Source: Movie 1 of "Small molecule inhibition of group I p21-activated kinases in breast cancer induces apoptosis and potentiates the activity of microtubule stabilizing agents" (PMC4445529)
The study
The authors examine the kinase PAK1 in breast cancer. They use FRAX1036, a small molecule inhibitor of group I p21-activated kinases, alone or together with docetaxel, a microtubule stabilizing chemotherapy drug, and study signalling, microtubules and cell fate in cultured cells.

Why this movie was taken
To follow individual living cells over time under each treatment. The cells are unsynchronized human U2OS osteosarcoma cells, chosen because they are flat and spread. They stably express GFP-Histone H2B (green, chromatin) and RFP-Tubulin (red, microtubules); both are overlaid on phase images (grey, cell shape). Spinning disk confocal microscopy, 40× objective. Four panels: top left, DMSO (control); top right, 2.5 μM FRAX1036; bottom left, 0.2 μM docetaxel; bottom right, 2.5 μM FRAX1036 plus 0.2 μM docetaxel. The caption gives one image every 10 min for 72 h of treatment, played at 15 frames/s; the file has only about 272 distinct frames (about 45 h at that interval), so the exact span is unsure. No clock or scale bar is visible in the first and last frames.

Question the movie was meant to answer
How do cell division, cell shape and the fate of individual cells compare over time between the four treatments?

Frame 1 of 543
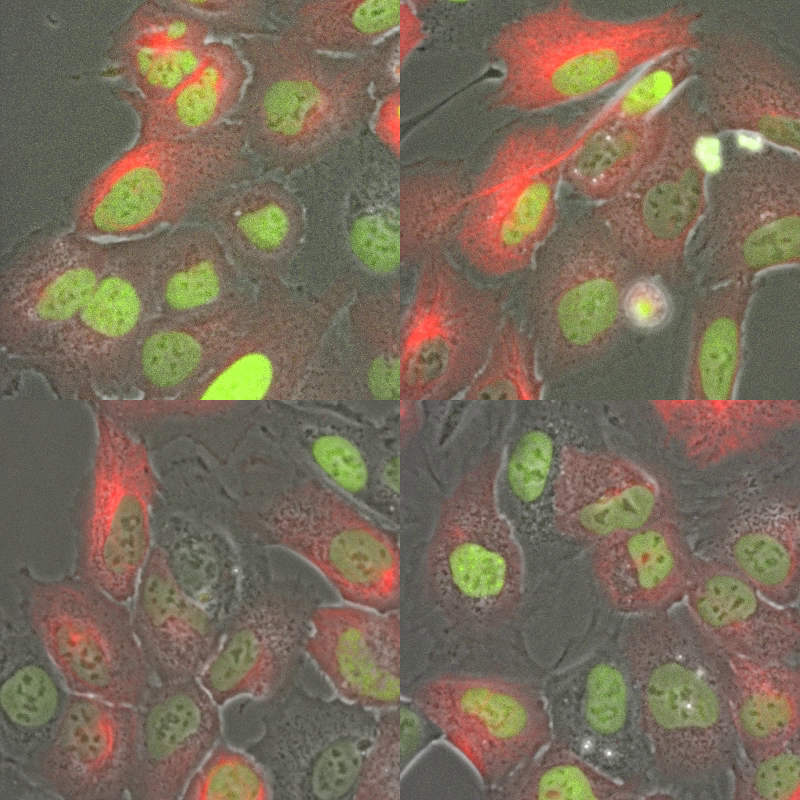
Nearly all the U2OS cells in the four treatments are in interphase: they are flat and spread, with smooth H2B-labelled nuclei in which nucleoli show as dark gaps in the chromatin. In many cells tubulin is densest beside the nucleus, probably where microtubules radiate from the centrosome. Tubulin varies widely between neighbours and is barely detectable in some, which reflects uneven reporter expression more than drug action.

Normally such a cell condenses its chromatin, rounds up, rebuilds its microtubules into a spindle, and divides once every kinetochore is attached. Docetaxel binds and stabilizes microtubules, so spindles cannot work properly; in other cells this causes mitotic arrest, then death or slippage into a multinucleated state. Group I PAKs regulate actin, adhesion and microtubule dynamics, so FRAX1036 could alter cell shape and spreading, and the combination tests whether PAK loss changes how cells fare under docetaxel.

The population is not pristine. A control cell has a lobed nucleus with a small separate chromatin body, probably a micronucleus, as is common in this chromosomally unstable line. In FRAX1036 alone, one rounded cell with compact chromatin could be mitotic or dying, and two dense, bright chromatin bodies are probably dead remnants. At this first time point, neither can be attributed to the drug.

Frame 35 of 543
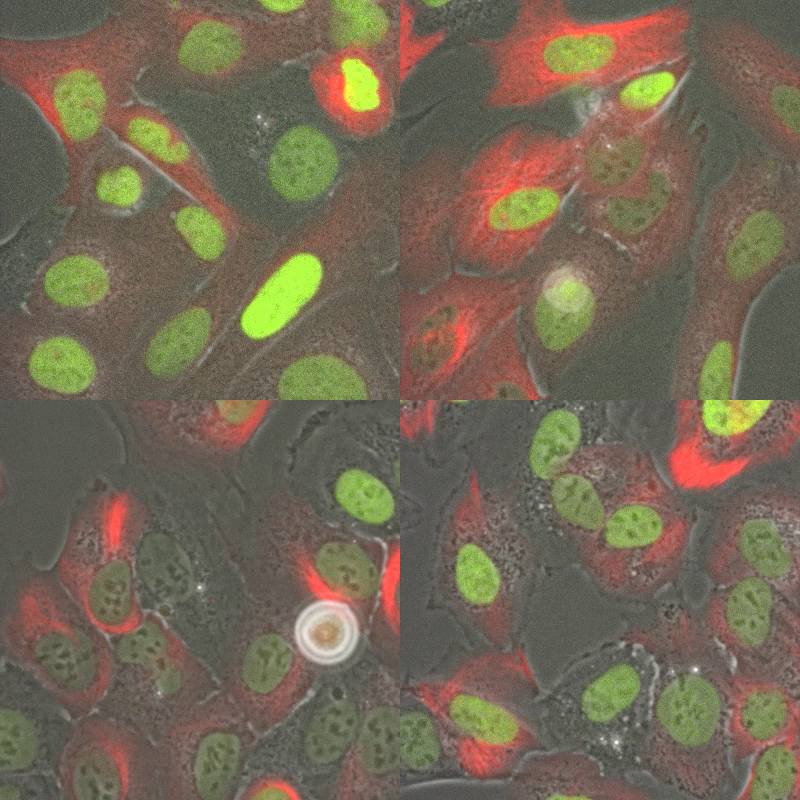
Within the first four and a half hours (10 min per distinct image, so about 8 min per movie frame), docetaxel has reorganized interphase microtubules. In docetaxel alone, diffuse or perinuclear tubulin gathers, from about two hours on, into thick bars and crescents beside nuclei, one forming a straight bundle. This fits taxane binding, which in other cells promotes lateral bundling and suppresses microtubule turnover. Some combination-treated cells form similar dense tubulin, so FRAX1036 does not visibly prevent this response.

One docetaxel cell rounded up within the first half hour and has stayed round without dividing. That suggests mitotic arrest, probably because a stabilized spindle cannot satisfy the checkpoint, but its chromosomes are not resolved, so death remains possible.

Control cells crawl past one another, their nuclei moving about two and a half times as far per image as those of FRAX1036 cells, which keep spread microtubule networks. PAK inhibition may slow adhesion turnover, though only a few cells are in view. The rounded FRAX1036 cell now overlies a neighbour's nucleus, undivided, making death likelier than normal mitosis; the bright remnants have left. No cell completes division in view.

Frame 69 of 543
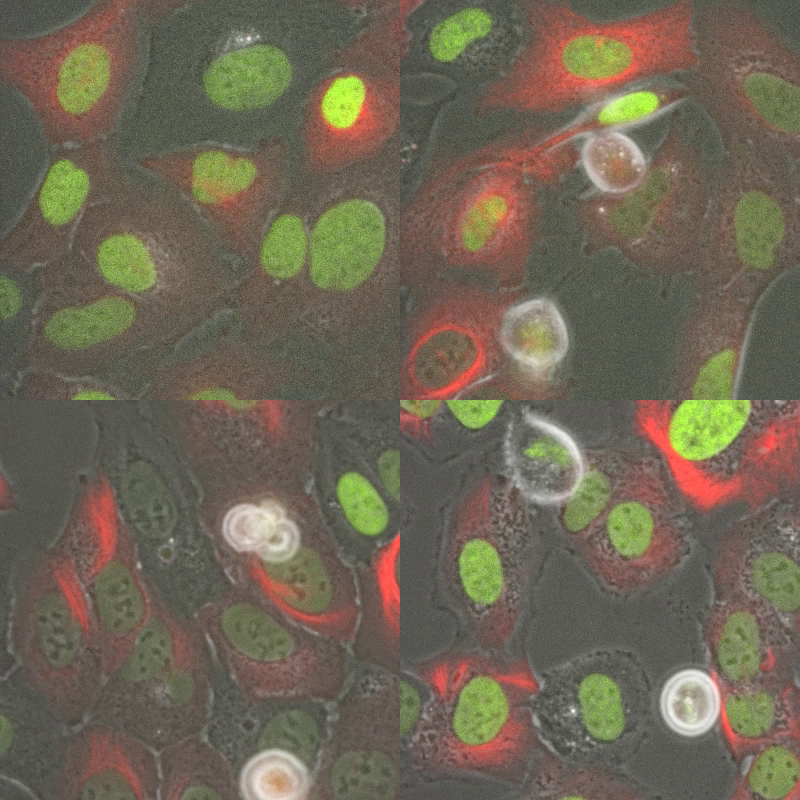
Docetaxel cells that enter mitosis are now getting stuck there. The docetaxel-alone cell that was already round stays so for about three more hours, then deforms and breaks into several phase-bright lobes. This could be death after arrest or a turbulent exit from mitosis; its chromatin does not yet tell. A second cell is round by mid-interval and stays round, with no cleavage.

In the combination, a flat cell rounds up early, trailing a retracting neck. It then remains round with clumped chromatin, as expected if stabilized microtubules keep the spindle checkpoint on. Another has just rounded with irregular, condensed chromatin, so FRAX1036 does not prevent mitotic entry. Bundles persist in interphase cells of both docetaxel treatments.

In FRAX1036 alone, two flat cells round late, one beneath the compact body. Mitosis or collapse is possible, as chromosomes are unresolved. Another's tubulin now rings its nucleus, so microtubule networks are less static than I described. Control cells remain spread and migratory.

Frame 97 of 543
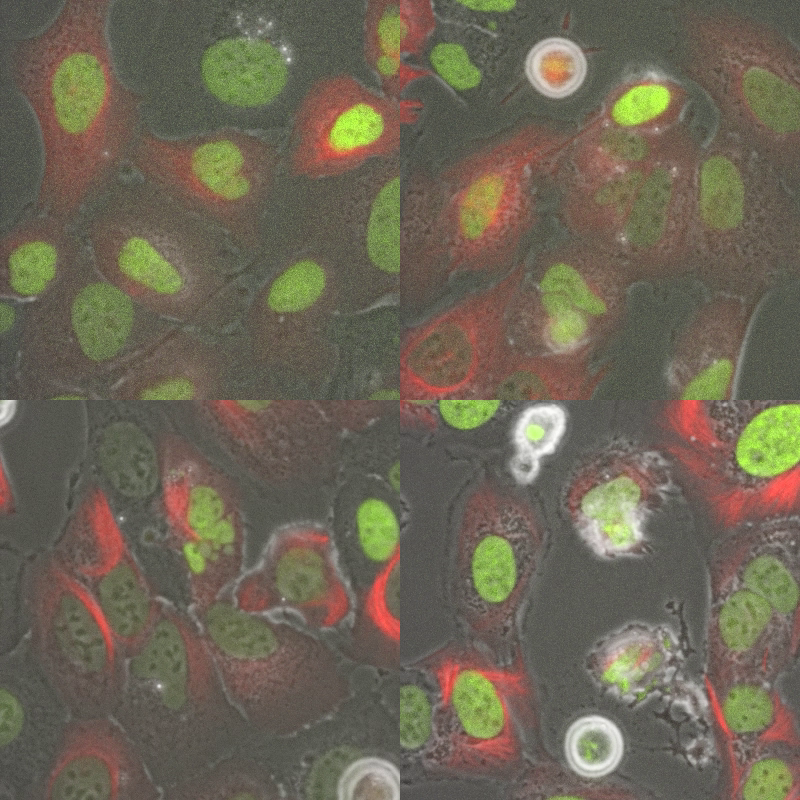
Mitotic arrest is now resolving into different fates. In docetaxel alone, the lobed cell rounds up again, then, after about 11 hours of arrest in all, flattens with its H2B split among many small nuclei. This is the mark of mitotic slippage: the cell leaves mitosis without segregating its chromosomes, and envelopes form around scattered groups.

In the combination, the newly rounded cell blebs and shrinks around one compact chromatin mass, so it probably died in mitosis within about two hours. The earlier round cell becomes ragged, with fragmented chromatin; death or failed exit would both fit. Two flat touching cells, their nuclei unequal in H2B, collapse one after the other without first rounding smoothly, suggesting death from interphase. Another flat cell rounds and stays arrested.

FRAX1036 alone still allows mitosis to finish. The cell beneath the compact body cleaves about an hour after rounding, with a separate bar of H2B in each half, and a neighbour cleaves after about two and a half hours. Both re-spread with crowded, overlapping nuclei, so lasting cytokinesis is uncertain. A third, at the edge, rounds and returns as two nuclei. A fourth rounds and stays round, tubulin concentrated centrally, probably in a spindle. Control cells stay flat and motile.

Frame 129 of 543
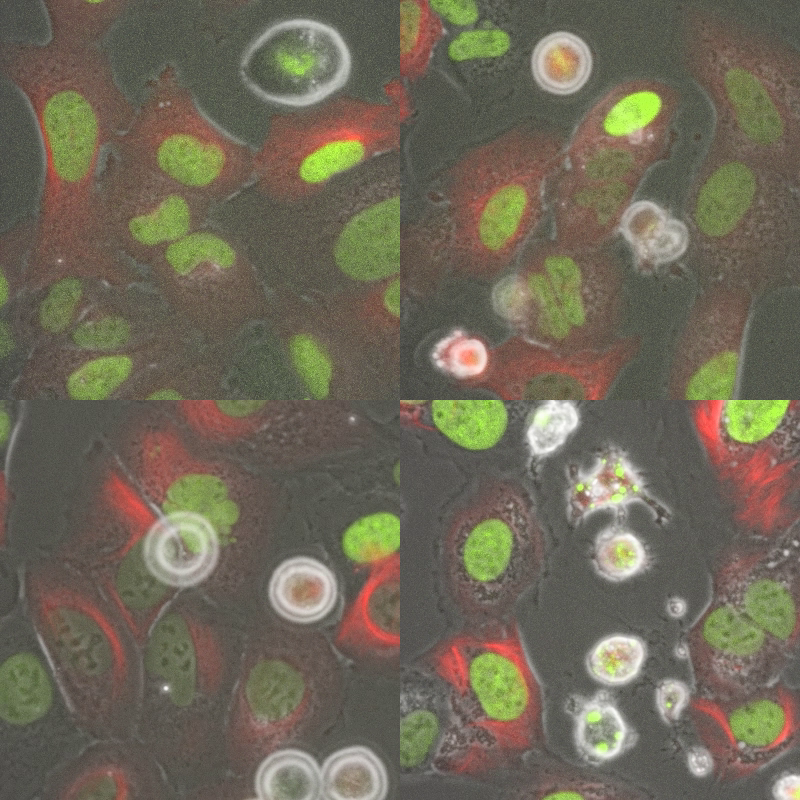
Control cells now show what an unimpeded mitosis looks like. One rounds, aligns its H2B-labelled chromosomes in a plate, cleaves within about 45 minutes of being flat, and soon has two daughter nuclei; a second follows the same course, and a third has just rounded.

No docetaxel-alone cell divides. Two more flat cells round up early and stay round for about four hours, consistent with a checkpoint held on by a stabilized spindle, while the slipped cell stays flat and multilobed.

In the combination, both ragged cells and the arrested one bleb. The two collapsed cells separate, one spreading out with chromatin in scattered dense globules. This fragmentation looks apoptotic and settles the earlier ambiguity in favour of death. Bundled interphase neighbours survive, so death strikes selectively, in at least two cases after rounding.

Under FRAX1036 alone, mitosis is slow or uncertain in some cells: one stays round throughout, more than five hours since it rounded. Two others round; one then blebs and probably dies, while the other becomes two-lobed, in late cleavage or blebbing.

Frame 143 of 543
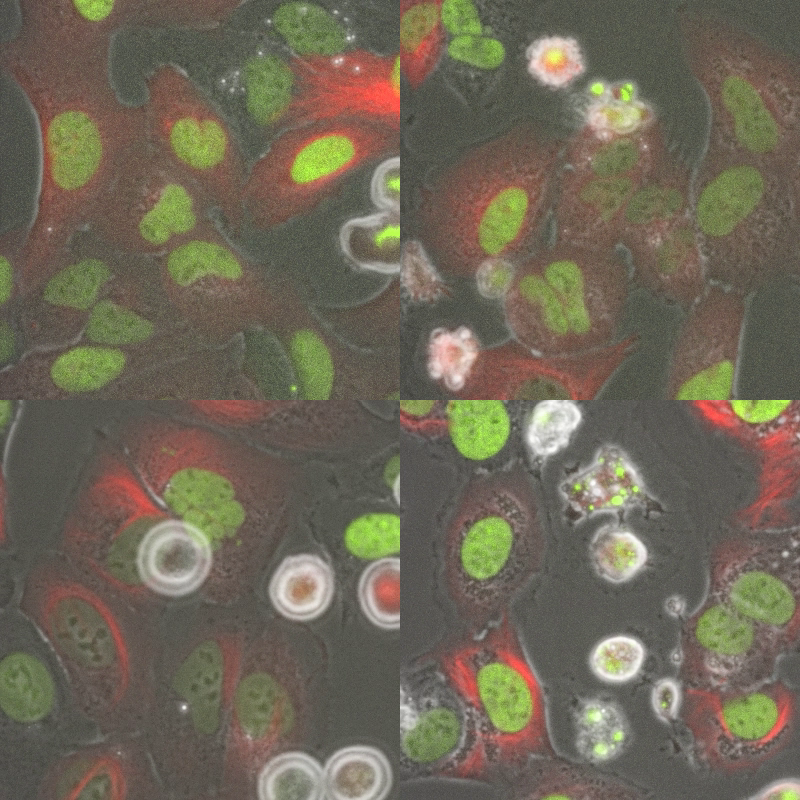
FRAX1036 alone is now killing cells by two routes, while sparing some divisions. A flat cell with a smooth, H2B-bright nucleus retracts within about 10 minutes and over the next half hour breaks its chromatin into dense globules, which is probably apoptosis from interphase. The long-rounded cell nearby, after about seven hours round, then blebs around one compact chromatin mass without dividing, as expected of death during mitotic arrest. The two-lobed cell, however, re-spreads as two thin lobes, each with a nucleus, so it was in late cleavage and PAK inhibition does not block every division.

Control mitosis stays fast: the rounded cell leaves two flattening daughters, and a large flat neighbour rounds, separates its chromosomes and furrows within about 45 minutes.

In docetaxel alone, another cell with bundled tubulin rounds up, its tubulin gathering centrally, while the earlier round cells remain undivided. In the combination, the cell with chromatin globules blebs widely, then loses its phase brightness, probably because its membrane has ruptured after apoptosis; flat neighbours survive.

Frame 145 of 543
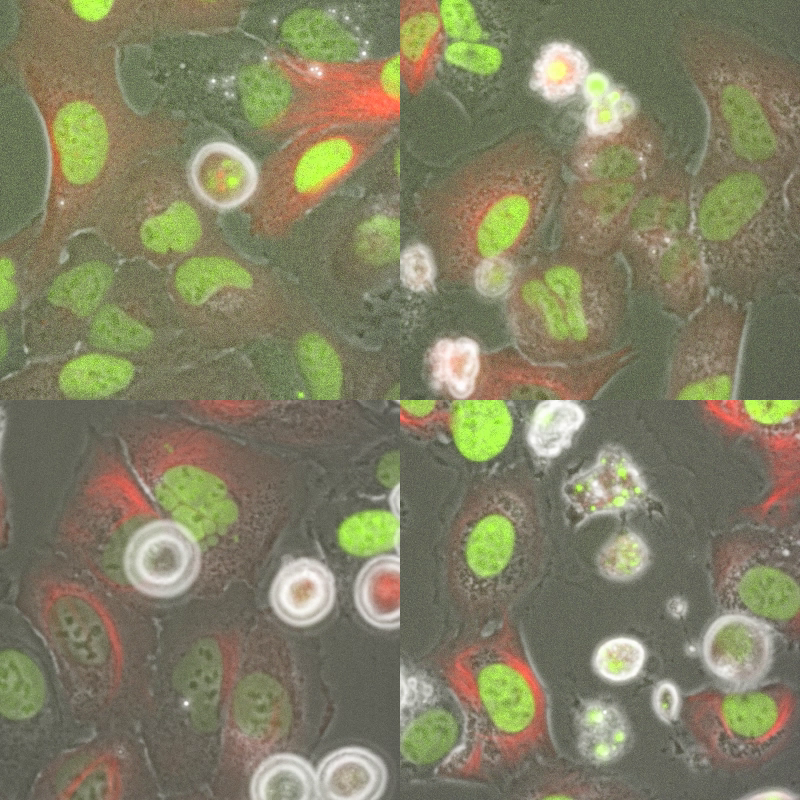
A control cell is entering mitosis. The cell with the notched nucleus first shows grainier chromatin and two tubulin foci at the nuclear edge, probably separating centrosomes. In the next image it has rounded with clumped chromatin around central tubulin, as expected once the nuclear envelope has broken down and the spindle is assembling. Its smooth outline favours mitosis over apoptosis. Cells in most panels change about as much between these two images as over three or more ordinary steps, and overall brightness jumps with them, so recording probably paused here and the speed of entry cannot be read. The furrowed cell's daughters meanwhile flatten, and the chromatin bar of the one best in view spreads into a rounded nucleus.

Under the combination, one of two adjacent flat cells rounds with irregular, condensed chromatin while its neighbour stays spread, so cells still enter mitosis; arrest cannot yet be judged. Nearby, a dying round cell pushes out a large bleb and loses phase brightness, probably through membrane rupture.

In FRAX1036 alone, the fragmented cell swells, then contracts into compact chromatin-containing bodies, strengthening the case for apoptosis. Docetaxel-alone cells remain round and undivided.

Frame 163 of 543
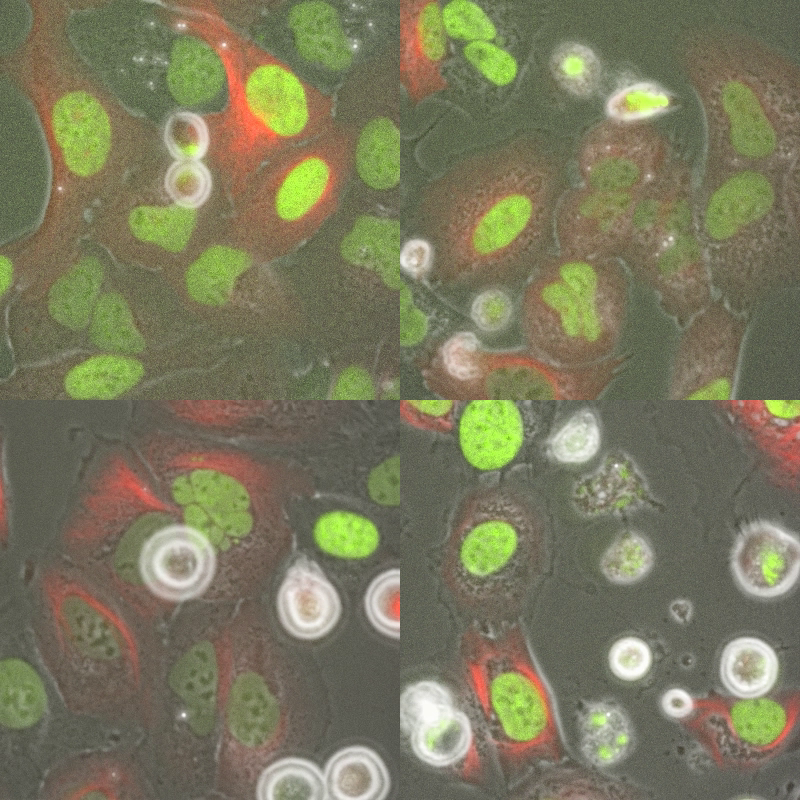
Control cells show that a normal mitosis has a built-in wait before it commits. The rounded cell stays round for about two hours, then splits into two small round daughters, probably once its last kinetochores attached.

Docetaxel-alone cells spend the same interval round without cleaving, and one becomes teardrop-shaped. The checkpoint is probably still on, since stabilized microtubules cannot attach chromosomes properly.

Under the combination, the recently rounded cell remains undivided. Its flat neighbour now rounds with clumped chromatin and retraction fibres, which favours mitotic entry; another flat cell rounds beside blebbing debris, where death is also possible. The fragmented cell dims to a ghost.

In FRAX1036 alone, the blebbing cell swells around compact chromatin, then shrinks and fades, consistent with secondary membrane rupture. The fragmented cell's pieces gather into one smooth body that elongates, but its dense chromatin still suggests death.

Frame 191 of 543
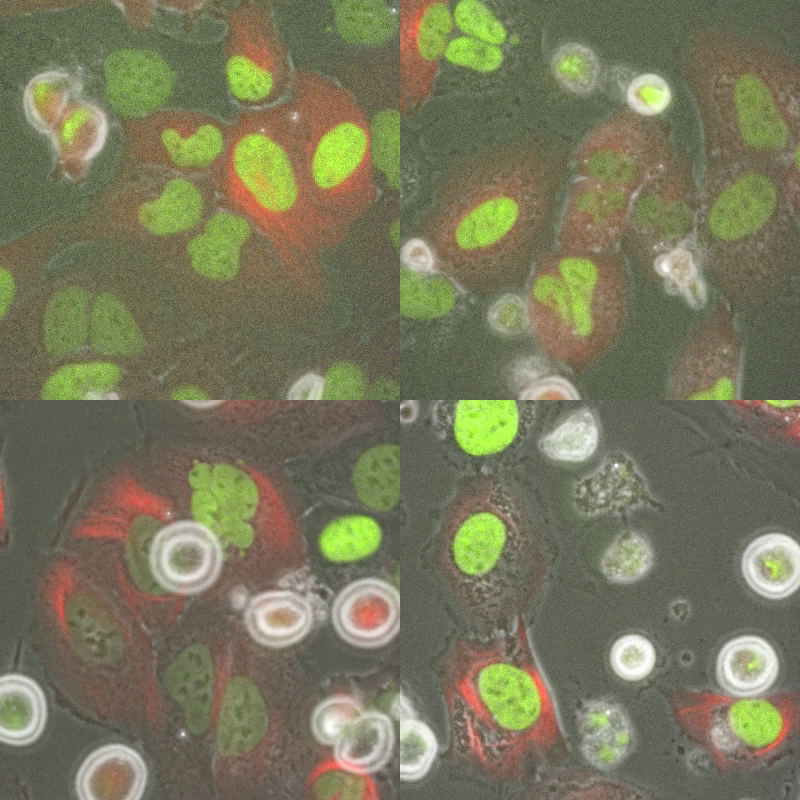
Control cells again complete mitosis. The two round daughters re-spread within about an hour and crawl apart, although one has a notched, horseshoe-shaped nucleus, so control nuclei are not always regular. A flat neighbour then rounds, holds its chromosomes as a plate for much of the next two hours, and cleaves with an H2B mass in each half, showing that chromosomes have separated.

In docetaxel alone, long arrests are ending. The teardrop cell blebs continuously and sheds fragments, and two adjacent round cells break into blebs after many hours without dividing. Death in mitosis or a turbulent exit would both fit, as their chromatin is hidden. Two flat cells newly round late, while a tubulin-bright cell remains round.

In the combination, the cell with retraction fibres rounds completely but keeps irregular chromatin without cleaving, supporting arrest. The fragmented cell's H2B signal fades further, as expected after membrane rupture and chromatin breakdown.

In FRAX1036 alone, a tubulin-rich flat cell retracts and a round cell appears in its place, either mitotic or dying. The lower daughter of the earlier two-lobed division collapses into blebs within about 20 minutes, some seven hours after cleavage, so a finished division does not ensure survival.

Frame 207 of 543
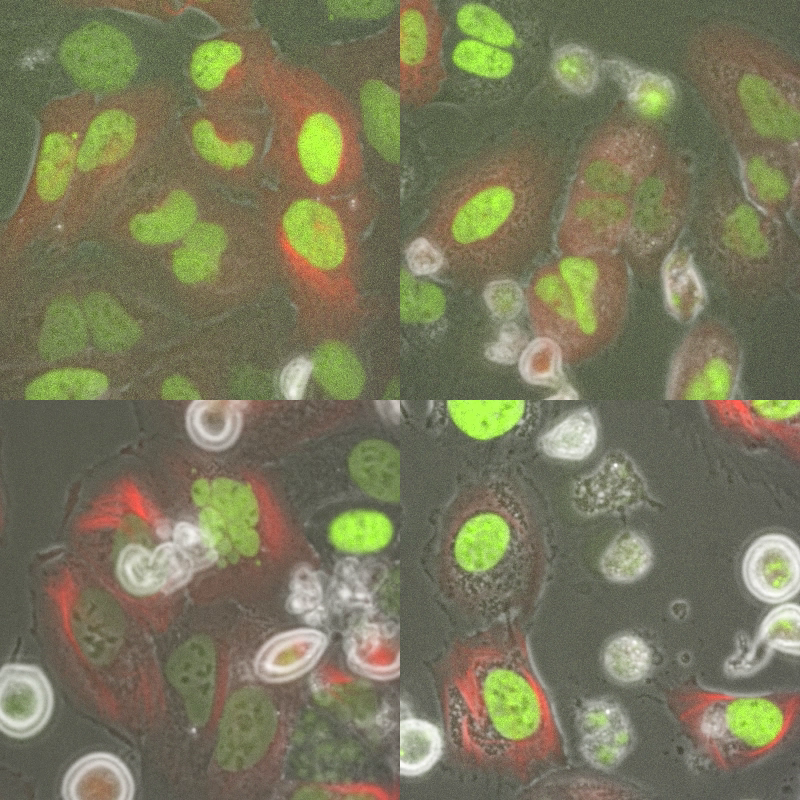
Docetaxel blocks chromosome segregation, whereas FRAX1036 alone can again leave it intact. A flat FRAX1036 cell rounds up, aligns its H2B-labelled chromosomes in a plate, separates them into two parallel sets and re-spreads as two daughters, all within about an hour and a half. PAK inhibition therefore need not prevent spindle assembly or checkpoint release. Nearby, the compact-chromatin cell loses phase brightness, probably through membrane rupture. The cleaved control daughters flatten on a similar time scale.

In docetaxel alone, a cell round for about 13 hours begins to deform and bleb within about 20 minutes. The tubulin-bright round cell then bursts into blebs within one or two imaging steps. The two adjacent blebbing cells flatten into cells with scattered small chromatin masses, so slippage is likelier than death; violent blebbing alone does not prove death.

In the combination, one undivided round cell blebs and extrudes a long protrusion, probably dying, and another loses phase brightness. A third keeps irregular chromatin and remains arrested.

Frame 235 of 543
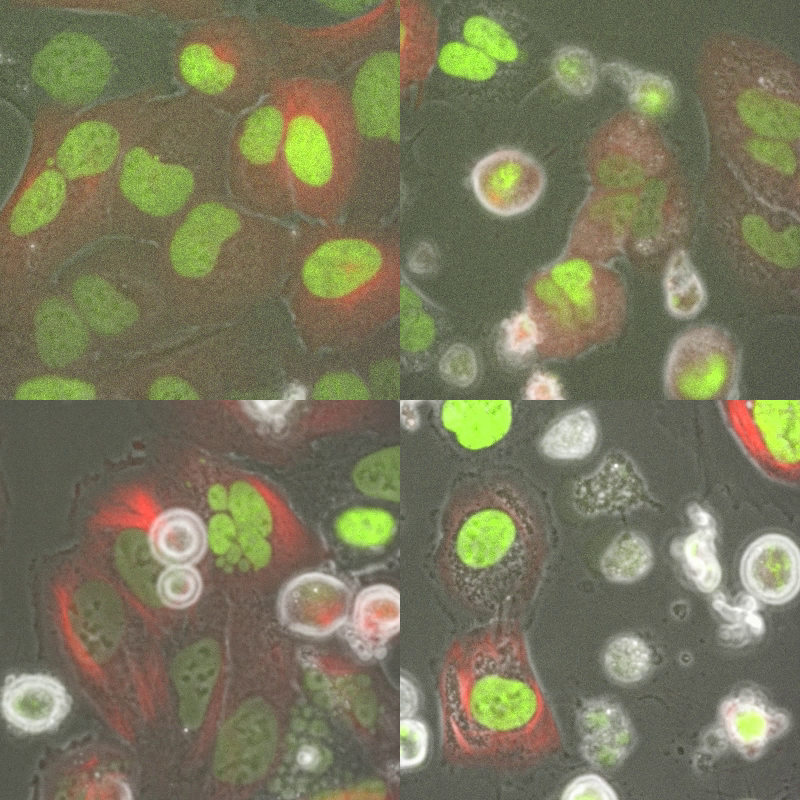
Bundled interphase cells are not safe in the combination. A flat, tubulin-bundled neighbour with an intact nucleus stays spread for over two hours, then retracts within about half an hour, blebbing around one dense H2B mass. The speed and lack of smooth rounding suggest apoptosis from interphase, though death soon after mitotic entry is possible. The round cell with irregular chromatin stays undivided, still probably arrested, while the blebbing one becomes twisted fragments with little H2B.

Docetaxel alone gives mixed outcomes. Slipped cells persist flat, their many small nuclei now distinct, supporting slippage. One cell, round for about four hours, blebs, then partly re-spreads with scattered chromatin, so it may be slipping too; a stretched one rounds up again without cleaving. Another blebbing mass settles into two unequal spheres, probably remnants.

In FRAX1036 alone, a flat cell rounds rapidly with condensed chromatin, probably entering mitosis, while two tubulin-bright bodies shrink and bleb. Its recent daughters stay flat. Control daughter nuclei enlarge in interphase, and the horseshoe-shaped one fills out to an oval.

